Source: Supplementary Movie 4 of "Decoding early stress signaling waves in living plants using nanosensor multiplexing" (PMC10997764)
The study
The authors infiltrate carbon-nanotube optical nanosensors, whose near-infrared fluorescence is quenched by their target molecule, into leaves of living pak choi plants. They monitor hydrogen peroxide (H2O2, a reactive oxygen species, ROS) and the plant hormone salicylic acid (SA) under different stresses.

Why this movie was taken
It is the high heat case (label "High Heat"). The end of a steel rod preheated to 50 °C was touched to the leaf tip for 30 s, at t = 15 min according to the movie legend (about 10 min in the main text). Left panel, red outline, "ROS": H2O2 map, 0-50 µM, black through purple, red and yellow to white. Right panel, blue outline, "SA": SA map, 0-40 µM, black to cyan. The two sensors occupy separate areas of the same leaf, on one side of the midvein. Colours are concentrations calculated from quenching relative to the start, not raw fluorescence. A reference sensor was also infiltrated. Imaging lasted 4 h, one image per 30 s; printed clock apparently hours:minutes. No scale bar seen.

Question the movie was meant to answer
Do the H2O2 and SA signals change after local heat stress, and if so when, where in each sensor area, and for how long?

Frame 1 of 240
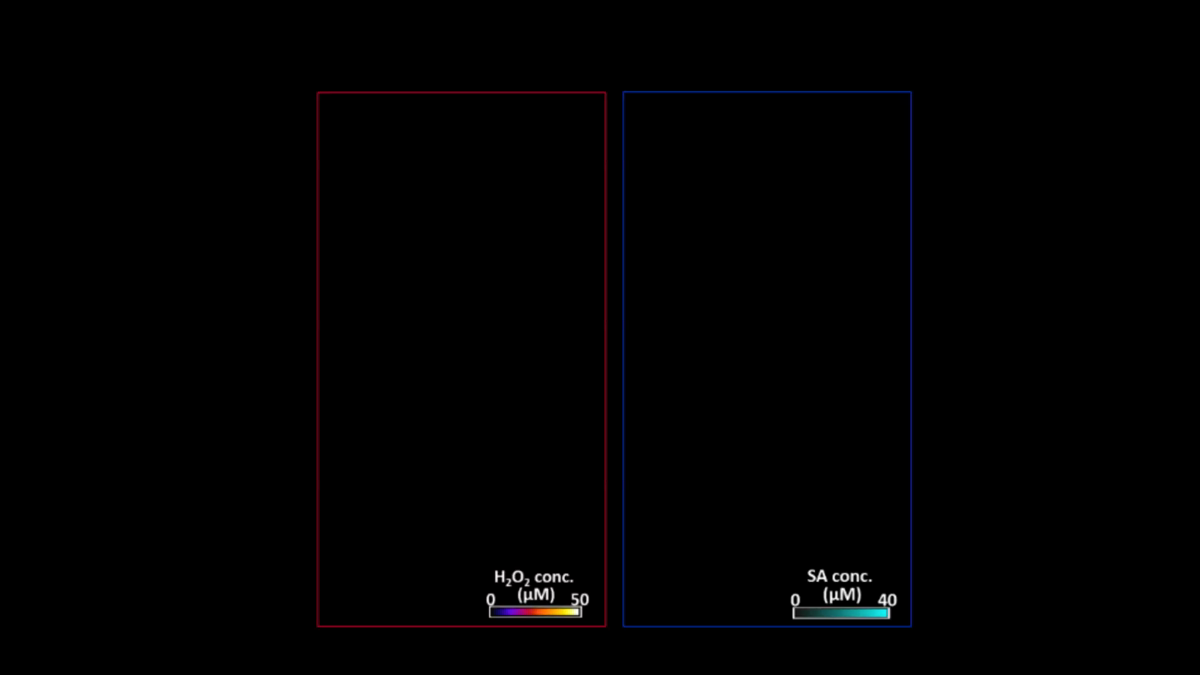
A living pak choi leaf is being monitored before its tip is touched with hot steel, through two patches of tissue infiltrated with nanosensors, one quenched by H2O2 and the other by SA. Leaf cells constantly make H2O2 in chloroplasts, peroxisomes and at the plasma membrane, where NADPH oxidases (RBOH) make superoxide that is converted to H2O2. Catalase and ascorbate peroxidase normally keep it low. SA is made more slowly from chorismate, by the isochorismate or phenylalanine pathway, and regulates defence and heat tolerance.

In other plants, local heat or injury triggers calcium influx and RBOH activity, and a self-renewing ROS wave can spread from cell to cell, often along the veins. The sensor patches lie away from the heated tip, so a response here would mean that a signal had travelled from the stressed cells. The experiment asks whether H2O2 and SA respond, and in what order.

Neither patch shows a measurable rise now: both maps are uniformly at zero. This is expected, because concentration is calculated relative to the start, so resting H2O2 and SA are subtracted rather than absent. No clock or leaf outline is visible yet, so this frame gives a reference, not evidence that the leaf is unstressed.

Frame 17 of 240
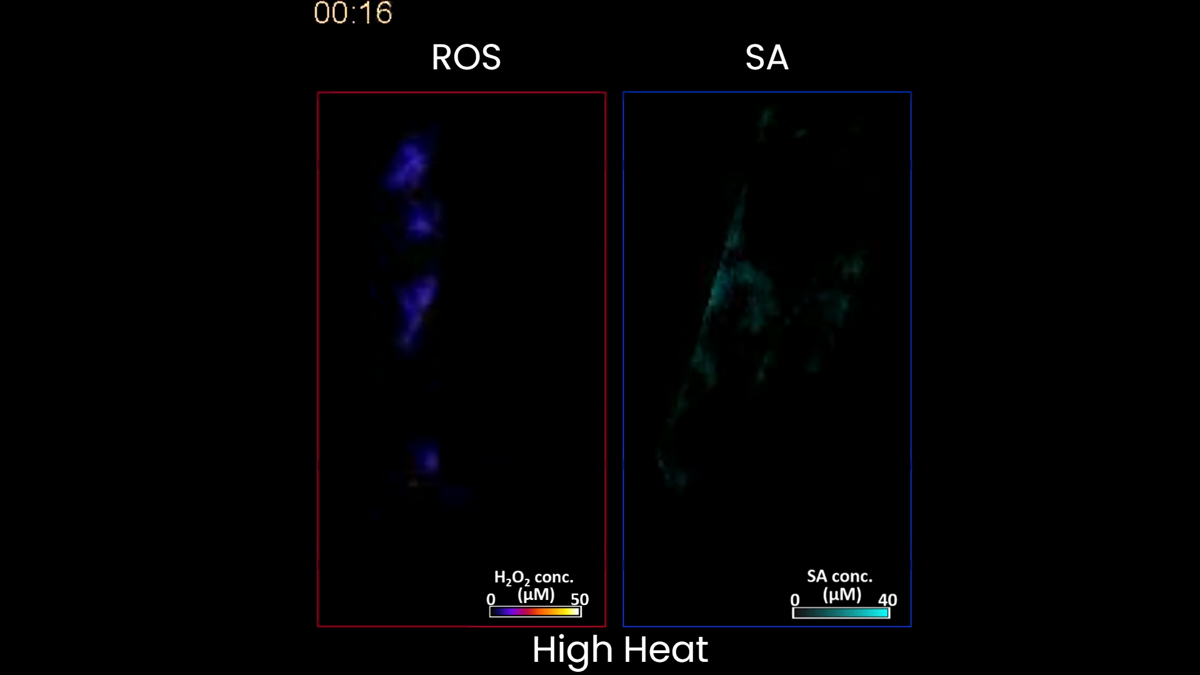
The leaf's H2O2 is just becoming detectable in the ROS sensor area, around the time its tip is heated. One faint spot appears at about 00:10, three more follow by 00:11 to 00:13, and the strongest reaches about 5-7 µM by 00:16. If the rod touched at 15 min, this rise began beforehand and heat could only have strengthened it. Spots just as faint also appear before 15 min in the wounded and high-light leaves of the same study, where no heat was used, so the first signal is not specific to heat.

RBOH activity triggered by calcium entry, outrunning catalase and peroxidases, could produce it. The separate spots lie along one line and could reflect a travelling signal, but uneven sensor loading or local differences in scavenging would look similar.

SA sensor quenching began by 00:04, before either stated heating time, so its start is not a heat response. The wounded and high-light leaves show the same faint early SA signal. One area fades while others strengthen, and a thin line lengthens along one edge. Handling may have raised SA, but baseline drift or slight leaf movement is at least as likely.

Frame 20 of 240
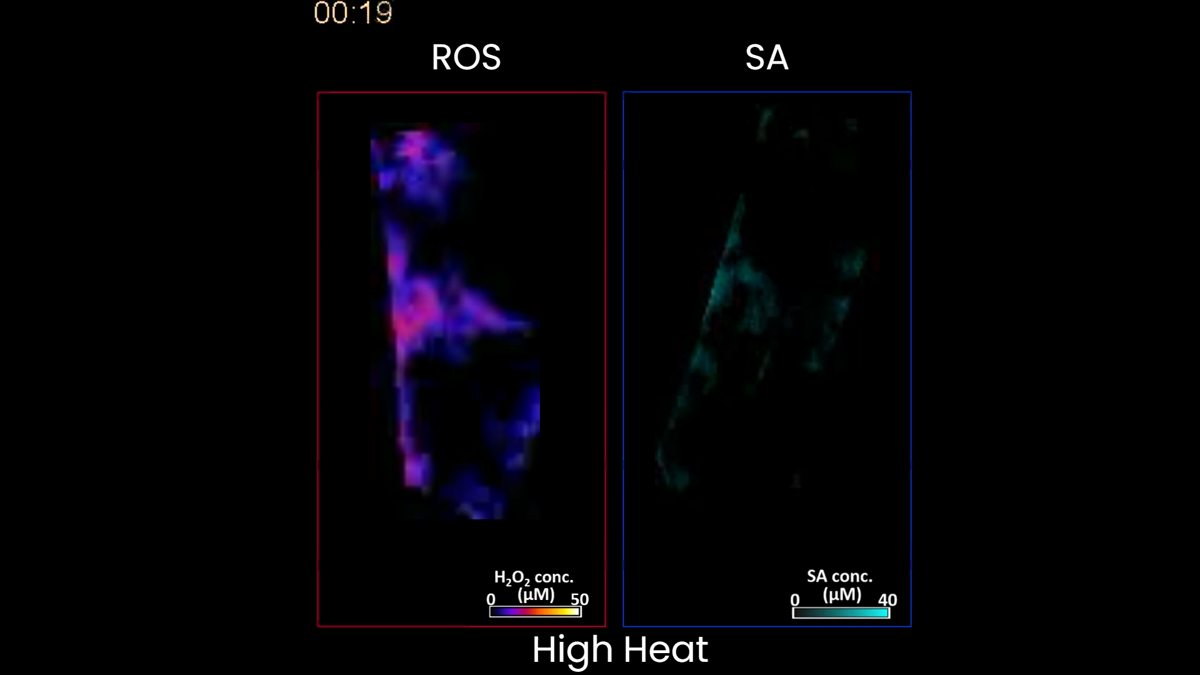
The leaf's H2O2 signal climbs sharply between 00:17 and 00:19, as the early low rise gives way to roughly 15-18 µM across about five times more of the ROS sensor area, strongest along one edge and in a central patch. Heat-triggered calcium entry and RBOH activity, perhaps with H2O2 from stressed chloroplasts, could outpace scavenging this quickly. In Arabidopsis, ROS waves cover centimetres per minute, so a real wave could cross this area between frames and show no direction.

The jump may not be purely chemical, because the pattern is rearranged as well as strengthened: one earlier spot goes dark, and a thin line and a side branch appear. Leaf movement could do this. The straight cuts that end the signal are only the border of the measured area, and the SA pattern beside it does not shift, so movement remains a suspicion.

SA shows no sustained change. A surge at 00:16 fills much of the sensor area, to about 17 µM at its strongest, and is gone by 00:17. That is too brief for hormone synthesis and clearance, and is probably an optical or handling disturbance. It would suit contact near 15 min but does not prove it.

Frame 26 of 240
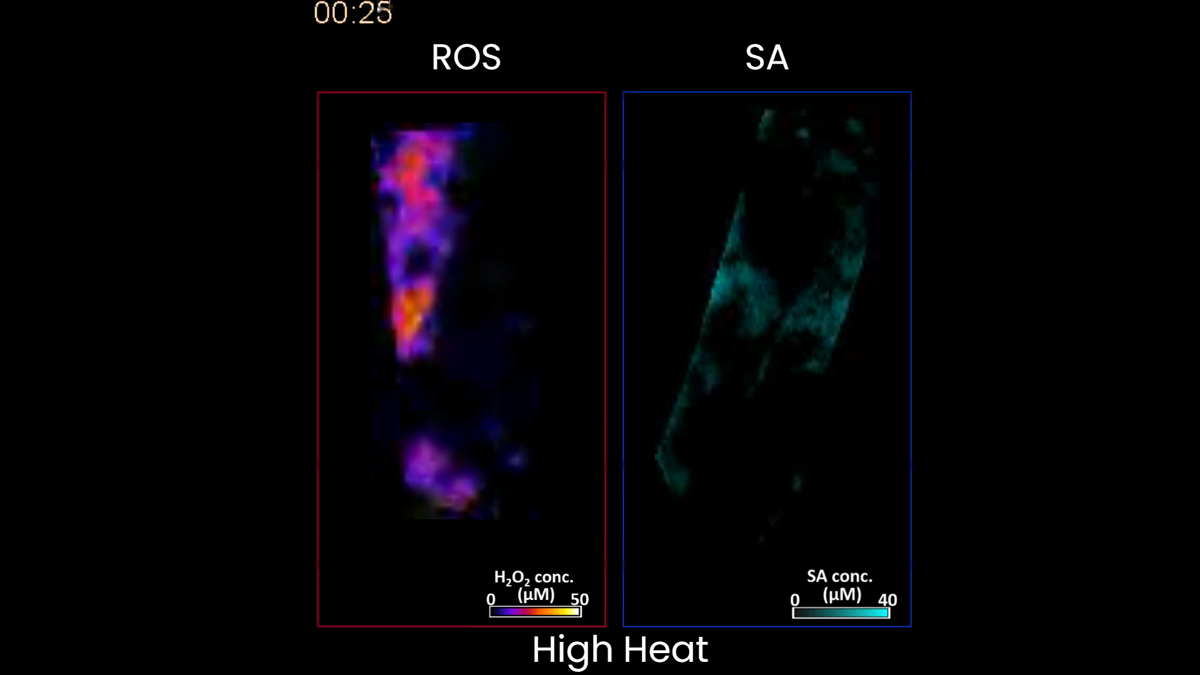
The leaf's H2O2 response is now building in place rather than spreading. The central patch climbs from about 20 to 30 µM between 00:19 and 00:25, and the tissue above it fills in to roughly 20-25 µM. Continued growth in the same tissue suggests sustained production, probably by RBOH and stressed chloroplasts, still ahead of catalase and peroxidases. Uneven sensor loading could exaggerate the hot spots.

The side branch and most of the thin edge line vanish by 00:20. Local scavenging could contribute, but such an abrupt loss suggests that they were shaped by a brief disturbance, perhaps leaf movement.

SA now starts a sustained rise: two areas separated by a dark strip, perhaps a vein, strengthen from 00:20 to about 10-12 µM at their strongest. They are the same areas that flashed at 00:16. The rise is fast for newly induced biosynthetic genes, so existing enzymes or release from stored SA glucosides are more plausible. However, SA's first step coincides with the H2O2 map's rearrangement, so movement may add to it. SA trails the main H2O2 rise, but order alone does not show that H2O2 triggers SA.

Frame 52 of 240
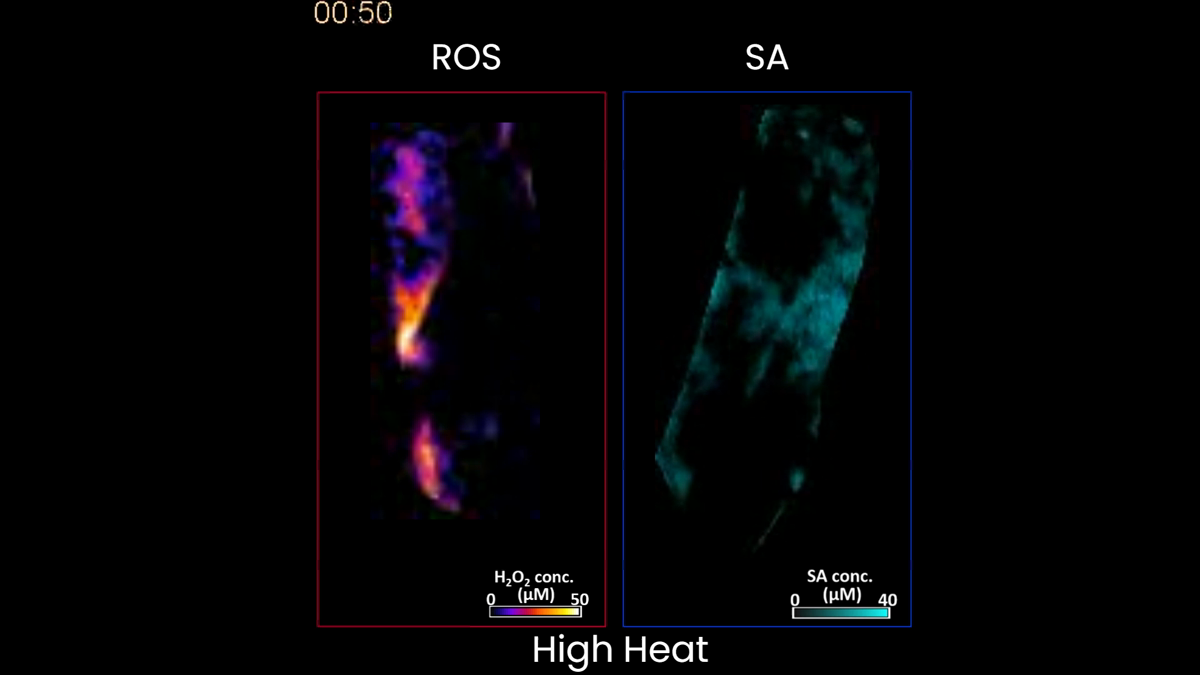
The leaf's H2O2 response now splits: scavenging appears to overtake production in the upper tissue, while the central patch keeps accumulating. The upper tissue peaks near 25-30 µM at about 00:34, then falls to roughly 15-20 µM by 00:50. This decline shows that sensor quenching can reverse there, and would fit waning RBOH activity with catalase and ascorbate peroxidase catching up.

The central patch instead narrows to a wedge whose tip nears the 50 µM ceiling, and the lower patch sharpens into a brighter crescent. Persistent local production is possible, but the narrowing, together with new thin streaks along the opposite side, also suits slow leaf bending or drift, so the peak values are uncertain.

SA does not rise evenly. One side more than triples its average, reaching about 16 µM at its strongest, while the area across the dark strip fades until about 00:41 and only then recovers. The two areas join across the strip by 00:50, so it is not a fixed barrier. Unequal changes suit local synthesis, release or conjugation better than one baseline drift for the whole sensor, though leaf bending could do the same. Slow SA accumulation alongside partial H2O2 loss does not show that one drives the other.

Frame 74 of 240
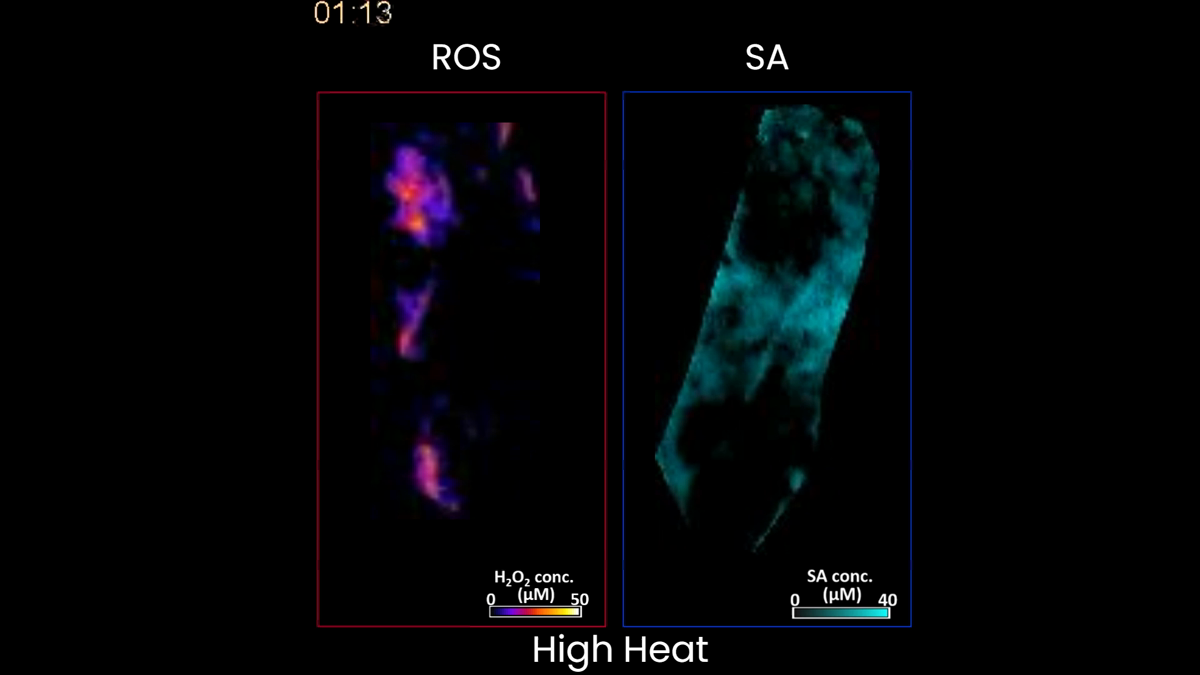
The leaf's central tissue is now clearing its H2O2: it holds near 50 µM until about 00:55, then falls steadily to roughly 10 µM, with about 20 µM left at the wedge tip by 01:13. The wedge fades largely in place, which fits catalase and peroxidases outpacing a waning source better than drift alone. The lower crescent weakens too, but less.

The upper tissue does the opposite, regaining H2O2 to about 25 µM in small foci. Its earlier decline was therefore not a lasting recovery. A second, local round of RBOH or chloroplast ROS production is possible, but slow leaf tilting could also brighten one patch while dimming another.

SA keeps rising, to about 24 µM at its strongest, and extends toward the opposite edge and far end, leaving two dark zones that may lack responding cells or usable sensor. Such slow accumulation fits continuing synthesis or release, though baseline drift could contribute. SA is known to affect ROS scavenging elsewhere, but the uneven H2O2 changes do not show that here.

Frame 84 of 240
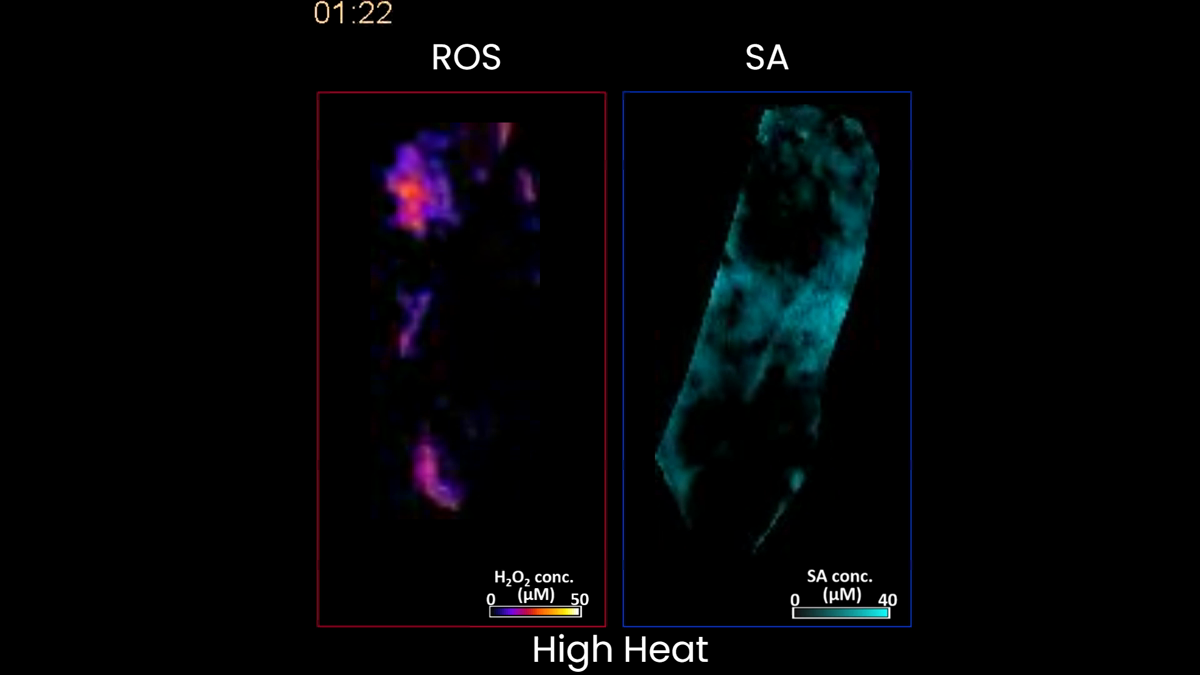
The leaf's H2O2 response is slowing toward a patchy balance. The central tissue keeps clearing H2O2, with its wedge tip falling from about 20 to 15 µM and the rest thinning to a faint fork below 10 µM. This is slower than its earlier collapse, as expected when catalase and peroxidases have less substrate, though a small ongoing source would look similar.

The upper tissue holds its second rise near 25 µM as its separate foci merge into one. H2O2 turns over quickly in leaves, so a held level probably means that production still matches scavenging there. A lasting optical offset from leaf tilt remains possible. The lower crescent stops its clear decline, becoming broader but less sharp at about 15-20 µM.

SA stays near 22-24 µM at its strongest with almost no spread, so its rise has paused. Synthesis or release may now be balanced by conjugation to glucosides, the usual route for removing free SA. The unchanged dark zones still cannot distinguish non-responding cells from poor sensor loading.

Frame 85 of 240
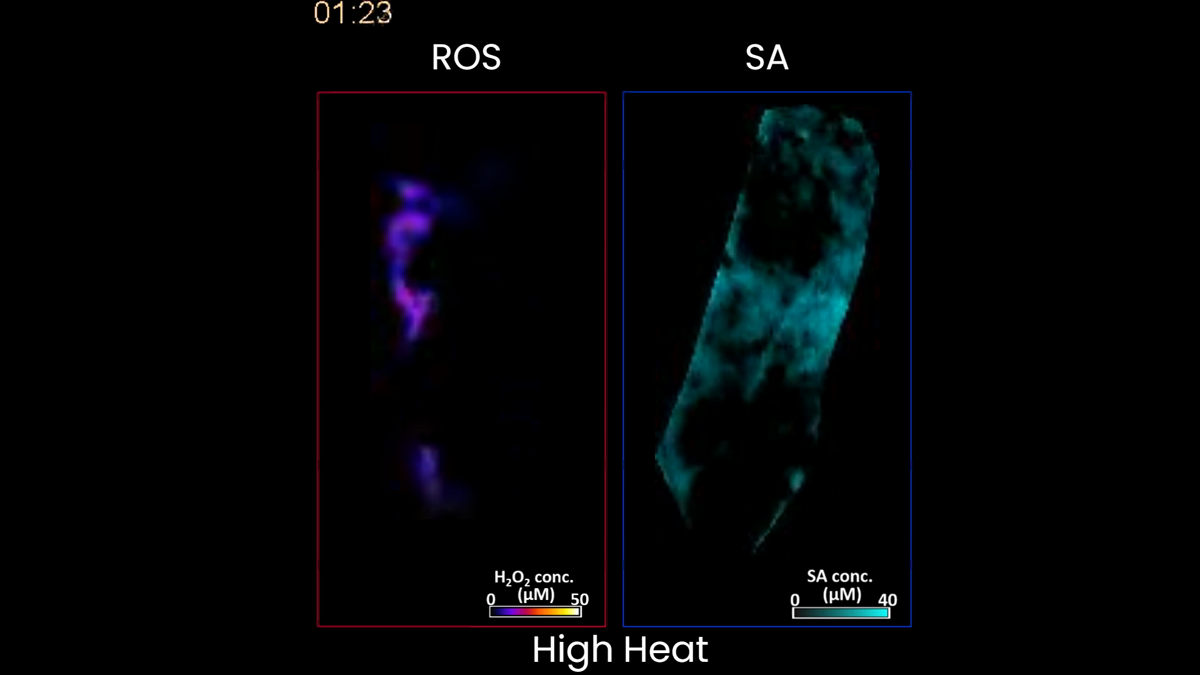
The leaf probably did not change its H2O2 chemistry this much in a minute; the tissue being read, or the way it was read, seems to have changed. Between 01:22 and 01:23 the upper tissue drops from about 25-30 to 10-15 µM, the lower crescent fades to below 10 µM, and the streaks at the opposite edge vanish. Catalase and peroxidases could clear H2O2 that fast, but the central fork does not fall with them. It holds or slightly strengthens, and joins the upper tissue through a strip that was dark. Simultaneous loss and gain, with the shapes redrawn, fits local leaf bending or a step in the reference correction better than scavenging. The patches do not shift together, so a simple slide of the leaf is unlikely.

The upper tissue's second rise, which I read as probable balanced production, now looks less secure.

SA is almost unchanged, so no matching disturbance or hormone response reached its sensor area.

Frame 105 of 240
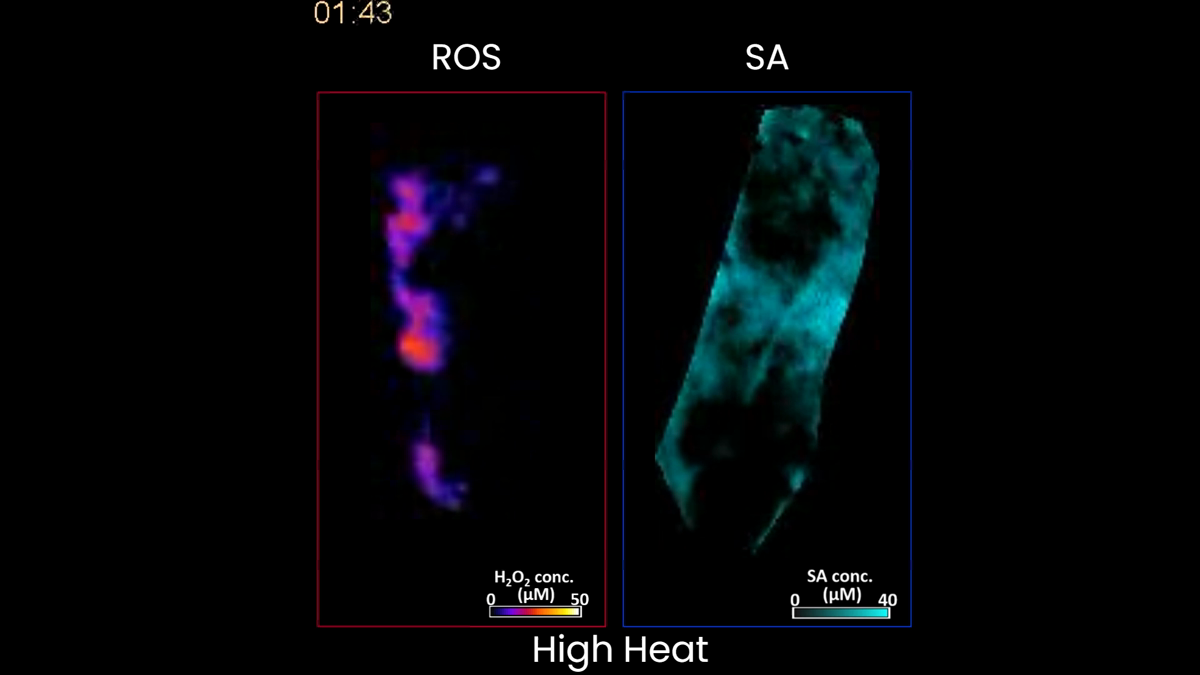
The leaf is accumulating H2O2 again, this time gradually and largely in place, so the earlier "patchy balance" was not a lasting endpoint. From 01:23 to 01:43 the upper tissue recovers to about 20 µM. The foot of the central fork fills in by 01:34, then becomes the strongest focus at about 25 µM. The lower crescent regains about 15 µM by 01:31, then nearly levels off.

Such unequal timing suits local production exceeding scavenging better than uniform baseline drift, though the rise follows an abrupt optical step, and slow leaf relaxation could contribute. A delayed round of RBOH or chloroplast ROS production is plausible; in Arabidopsis, the immune response to flagellin oxidises an H2O2 reporter in two phases [PMC10069903].

SA's pause continues: it stays near 22-25 µM at its strongest until the last image, where it jumps to about 28 µM across nearly the whole sensor area within a minute. Hormone synthesis would hardly act so fast and so widely, so this surge is probably optical and does not end the pause. SA can inhibit catalase in other plants [PMC9856608] and might help sustain H2O2, but the separate sensor areas cannot show that link.

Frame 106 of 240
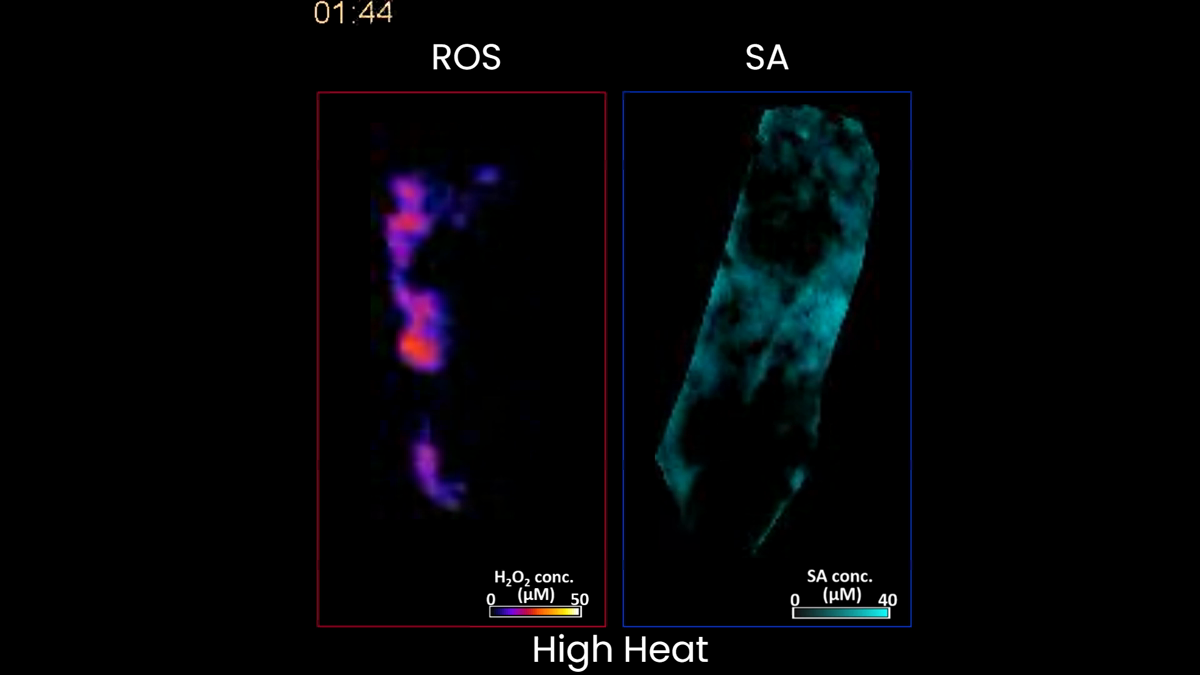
The leaf probably neither made nor lost this SA: the surge at 01:43 is over one minute later, and the sensor is back close to the level it held before. Between 01:43 and 01:44 SA falls across nearly the whole sensor area, from about 28 to 24 µM at its strongest. Cells remove free SA mainly by conjugating it to glucosides or hydroxylating it, normally over much longer times, and would hardly do so in step across the whole area. A brief change in sensor brightness or in the reference correction explains both the rise and the fall.

The pattern keeps its shape. Strong tissue loses more than weak tissue, about 6 against 2 µM, so the disturbance acts more like a change of gain than an equal offset. Weak tissue drops toward zero and the dark zones widen again. Their borders therefore depend partly on sensor brightness, and do not mark fixed groups of non-responding cells.

H2O2 is nearly unchanged, with its central focus still at about 25 µM, so no matching ROS change accompanies the SA drop.

